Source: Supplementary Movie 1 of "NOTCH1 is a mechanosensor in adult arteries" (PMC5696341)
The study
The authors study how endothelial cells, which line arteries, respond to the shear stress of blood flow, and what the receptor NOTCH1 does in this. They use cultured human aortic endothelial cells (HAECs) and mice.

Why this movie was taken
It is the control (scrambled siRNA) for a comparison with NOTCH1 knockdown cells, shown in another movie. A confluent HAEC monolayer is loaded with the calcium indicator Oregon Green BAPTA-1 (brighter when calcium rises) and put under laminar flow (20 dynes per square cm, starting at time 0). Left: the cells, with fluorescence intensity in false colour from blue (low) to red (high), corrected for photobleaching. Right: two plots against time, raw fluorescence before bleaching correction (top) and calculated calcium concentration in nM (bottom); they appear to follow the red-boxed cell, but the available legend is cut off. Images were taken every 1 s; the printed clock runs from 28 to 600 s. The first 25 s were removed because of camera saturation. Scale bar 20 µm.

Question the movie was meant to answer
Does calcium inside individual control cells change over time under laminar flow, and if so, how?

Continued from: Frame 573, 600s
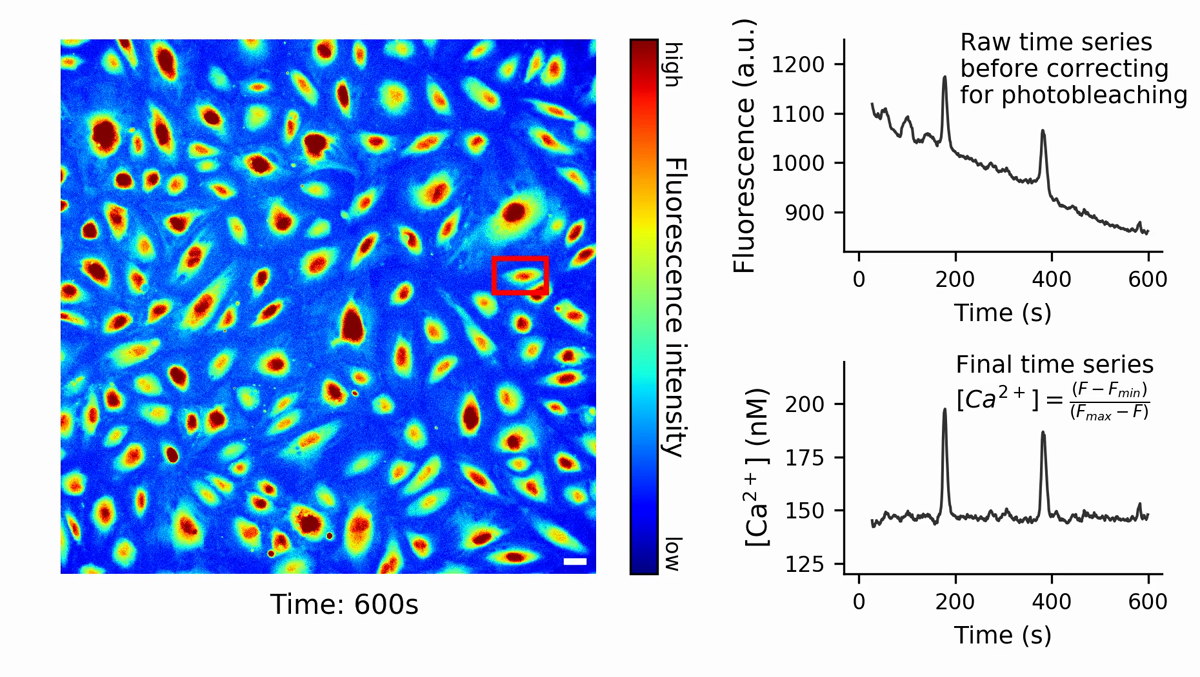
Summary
Endothelial cells hold cytosolic calcium low by pumping it into the ER and out of the cell. In other work, shear opens membrane channels and promotes release through IP3 receptors. Here a confluent control sheet is most active as the record opens. About 16 of roughly 150 cells are falling from a transient or spiking between 28 and 52 s, including an elongated cell left of centre that flares at 38–41 s and recovers by 52 s. After that most cells stay near a stable level, and only six are seen to fire, nine spikes in all: a right-edge cell at 86 s, the boxed cell at about 178 s (197 nM) and 382 s (187 nM), an upper-left-edge cell at 220 and 289 s, a cell below centre at 304 s, a left-edge cell at 454 and 510 s, and a weak rise at the lower edge at 486 s. The boxed cell otherwise sits at about 143–151 nM, with a small rise to 153 nM near 582 s. Fast rises and prompt recovery fit regenerative release, probably through IP3 receptors, then pump clearance, although channel entry could contribute. No sustained rise follows a spike.

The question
Yes, calcium changes within individual control cells under laminar flow, as brief, asynchronous spikes from a steady baseline. They are clustered in the first 25 s of the record and then sparse, with at least three cells firing more than once. The boxed cell's two spikes show it with raw and corrected signals agreeing; its neighbours stay flat during both. Most cells never visibly spike, although events in the brightest, display-saturated cells could be missed. Slow brightness shifts shared by the whole sheet look like illumination or correction effects, so a small calcium change common to all cells cannot be judged. Without pre-flow or no-flow recordings, and with the first 25 s removed, the movie cannot show that shear causes the spikes. In the paper's knockdown movie, judged the same way, about 80 brightenings occur in about 50 of roughly 185 cells, against about 20 in 16 cells here. NOTCH1 loss therefore goes with more calcium activity, but this is one field each, with separately scaled displays.

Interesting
First, activity is heaviest at the start, mostly in the lower third of the sheet. This may be the tail of a response to flow onset followed by adaptation; in umbilical vein endothelium, flow onset raises mitochondrial calcium in every cell within 1 s and it then declines (PMC9729216). I am confident that calcium falls in these cells, less so of the cause; unsaturated recording from before flow, with a ratiometric dye, would decide.

Second, the boxed cell's spikes are about 204 s apart, and a small rise comes near 582 s, close to the next expected beat. This could be a slow oscillator whose third release failed to become regenerative. Two other cells repeat after about 56 and 70 s, so no single period holds for the sheet. Confidence is low; longer recordings with an ER calcium sensor and IP3-receptor block would test it.

Third, spikes stay confined to single cells. The neighbours of the boxed cell and of the right-edge cell do not follow, so gap-junction or ATP signalling may be too weak to recruit them. One touching pair in the first seconds, where one cell peaks as the other fades, is a possible exception. Uncaging IP3 in one cell, with and without gap-junction or purinergic blockers, would test this.

